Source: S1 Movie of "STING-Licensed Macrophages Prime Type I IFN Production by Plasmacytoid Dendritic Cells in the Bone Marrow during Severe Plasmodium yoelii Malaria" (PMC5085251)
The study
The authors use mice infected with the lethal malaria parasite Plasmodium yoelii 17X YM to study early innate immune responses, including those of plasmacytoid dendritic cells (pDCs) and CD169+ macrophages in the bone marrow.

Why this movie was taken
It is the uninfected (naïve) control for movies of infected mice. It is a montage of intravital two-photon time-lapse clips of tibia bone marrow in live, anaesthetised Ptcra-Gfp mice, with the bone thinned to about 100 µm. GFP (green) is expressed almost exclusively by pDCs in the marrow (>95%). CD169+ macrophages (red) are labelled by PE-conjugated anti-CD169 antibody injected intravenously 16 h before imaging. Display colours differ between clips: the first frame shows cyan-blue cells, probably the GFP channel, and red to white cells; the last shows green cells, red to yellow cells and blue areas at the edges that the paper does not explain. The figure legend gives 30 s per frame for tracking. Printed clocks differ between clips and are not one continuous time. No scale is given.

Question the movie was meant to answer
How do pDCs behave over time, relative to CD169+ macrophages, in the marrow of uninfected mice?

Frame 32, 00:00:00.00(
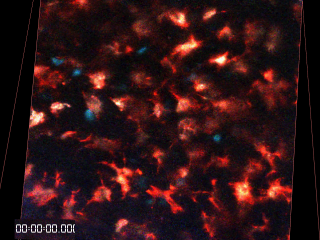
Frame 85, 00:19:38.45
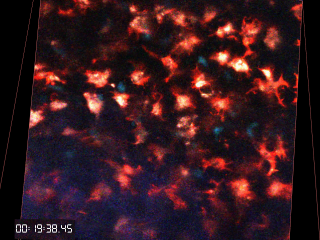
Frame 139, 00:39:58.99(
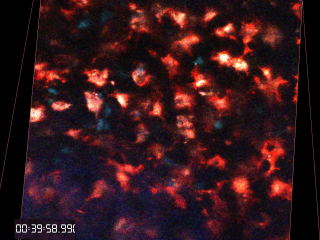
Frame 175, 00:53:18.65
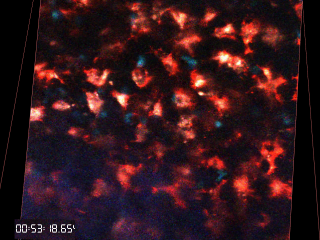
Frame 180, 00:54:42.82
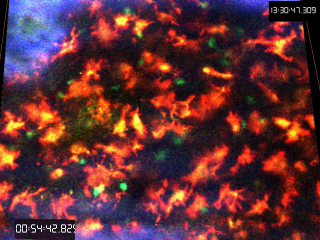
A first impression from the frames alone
A macrophage process appears beside the resident pDC while that pDC lengthens, and both changes reverse together. Seen: by about frame 79 a thin, beaded anti-CD169+ process hangs from the macrophage toward the gap pDC, and it was not evident at frames 43-55. The pDC becomes rod-shaped (frames 91-115), with its near end at or close to the process tip around frames 103-115. By frame 139 the process is no longer evident and the pDC is round again, still in its gap. Earlier notes treated this pDC as probing alone. Inference: the macrophage may start the contact by probing, with the pDC lengthening along or pulling on the process. Focal change could reveal and hide the process, but would not easily explain the matching pDC shape change.

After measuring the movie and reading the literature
Macrophage "reach" toward immune cell tracks focus drift
In one uninfected mouse, a thin macrophage arm seems to come and go beside an immune cell that lengthens and rounds up, but the arm's changes follow a slow drift of the whole picture better than they follow the cell, so this single event gives no good sign that either cell drives the other.

The question was whether a marrow macrophage in an uninfected mouse reaches for a plasmacytoid dendritic cell (pDC) that lengthens and rounds again as the arm withdraws. This is one event, without depth data, so cause and true contact remain untested.

What is seen: a thin CD169+ process becomes visible by about frames 57-62, is strongest at 77-83 and fades to a stub by about 122. The pDC is a rod mainly at 89-122, then round. In all 11 images of frames 104-122, about 8 min, its top lies within 2 px of the process tip.

The timing fits a shared cause poorly. The process had half faded by frame 96, some 10 min before the pDC rounded. The pDC was longest at 94, before contact, and had elongated at 42-47 with the visible tip 20 px away. On the other side, the process does reach its floor at about 122, as the pDC rounds at 124.

The process changes follow bone haze rather than the pDC. Over 8 images, changes correlate at r=0.91 with haze, matched by none of the other time shifts, but 0.02 with pDC length. The field also shifts by 2.5 px, and 22 of 71 red maxima follow the process. I infer that haze reports depth. The explanation is incomplete: at equal haze the distal process is 42 on the rise, 32 on the fall and 22 late, and 49 of 71 maxima do not follow it. Some real shortening may be present. In S2's second clip a process fades as haze rises (r=-0.96, opposite sign, one trend), which agrees with drift but does not prove it.

The pDC's shape mostly fits crawling. Its long axis lay within 31 degrees of separate earlier motion in 14 of 16 steps, and within 22 degrees of later motion in 12 of 15. AR >=1.8 occurs in 35% of 2115 other observations. Crawling does not explain why it stays a rod while parked. A clip-2 pDC that stretches repeatedly on a macrophage shows that pDC-led attachment is possible.

The source paper reports transient naive pDC-macrophage contacts, about 11 min on average, and the 2022 eLife paper measures them again. Neither describes process dynamics in the passages read. The best reading, about 0.6, is drift plus an ordinary pDC visit. Original z-stacks with depth registration, across many pairs, would be needed to show more.

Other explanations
A. The macrophage probes first and induces elongation (first reader). For: the process is visible before the main rod phase; the pDC top sits at its tip in 11 of 11 images at 104-122; floor and rounding coincide. Against: process changes follow haze and not pDC length; the pDC elongates at 42-47 with the tip 20 px away and is longest before contact. Not tested in depth or in other pairs. About 0.07.

B. pDC-led contact with some real shortening of the process. For: the pDC moves up to the tip at 102-107 and stays stretched while parked; the distal process is dimmer at equal haze later; in clip 2 one pDC stretches repeatedly with an arm on a macrophage. Against: no depth data, one event. About 0.25.

C. Overlap in projection without contact. For: tilted volume view, no depth. Against: it pauses just at the tip. About 0.3 for this point alone; compatible with the main reading.

D. Both shape changes from depth drift. For: depth could crop a cell too. Against: pDC length changes do not follow the process, and rounding is abrupt while haze is smooth. About 0.08.

E. Bleaching or display scaling. Mean red stays 47-53 and does not follow the process. Below 0.05.

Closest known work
Nearest: PMC9648966 (eLife 2022, opened in passages), same reporter, label and site. Naive pDCs move at about 7 um/min; contact with macrophages about 2 min, rising to 16 min in infection; pDCs in infected mice are elongated near macrophages and round when pertussis toxin blocks chemotactic signalling. Same: contact, shape and motility of pDCs. Differs: population averages; no single macrophage process followed in the passages read.

PMC5085251 (source, opened): transient naive contacts averaging about 11 min; no process dynamics.

PMC11254756 (Nature 2024, opened in passages): patrolling marrow pDCs contact megakaryocytes; different partner.

PMC3365896 (abstract only): lymph-node CD169+ macrophages have long processes and shed CD169+ blebs; different site and cells.

Left as new: only the untested possibility that the process shortens, or the pDC holds its stretch, during the dwell (1 event).

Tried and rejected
Field components: the first explained none of the distal signal (R2 0.0); two explained 92%, but shifted controls reached 16-73% (my first draft gave 11-73%). Three components are useless, since controls reach 75-84%. Patch count: 39 patches follow the process, but 4 of 20 time shifts gave 38-61, so the count is not decisive and I dropped it as main evidence; 2 patches followed it inversely. Of the 4 distant patches displayed in a check, only some visibly fade again. Matched-haze test: partly against depth alone. Lag scan: best r about 0.5 with pDC length 9 images later; with one slow hump each, not evidence of cause. Axis against separate displacement: 2 of 16 earlier and 3 of 15 later steps were far off axis (68-85 degrees). Speed-AR correlation in other tracks was weak (median rho 0.16). S2's process change has one trend only and the opposite sign to clip 1; it could include real retraction. Tip tracing before frame 57 sits near the soma. Cross-movie shape counts used a simple colour threshold and were not used. The first clip-2 crop was misplaced, repeated in a check.

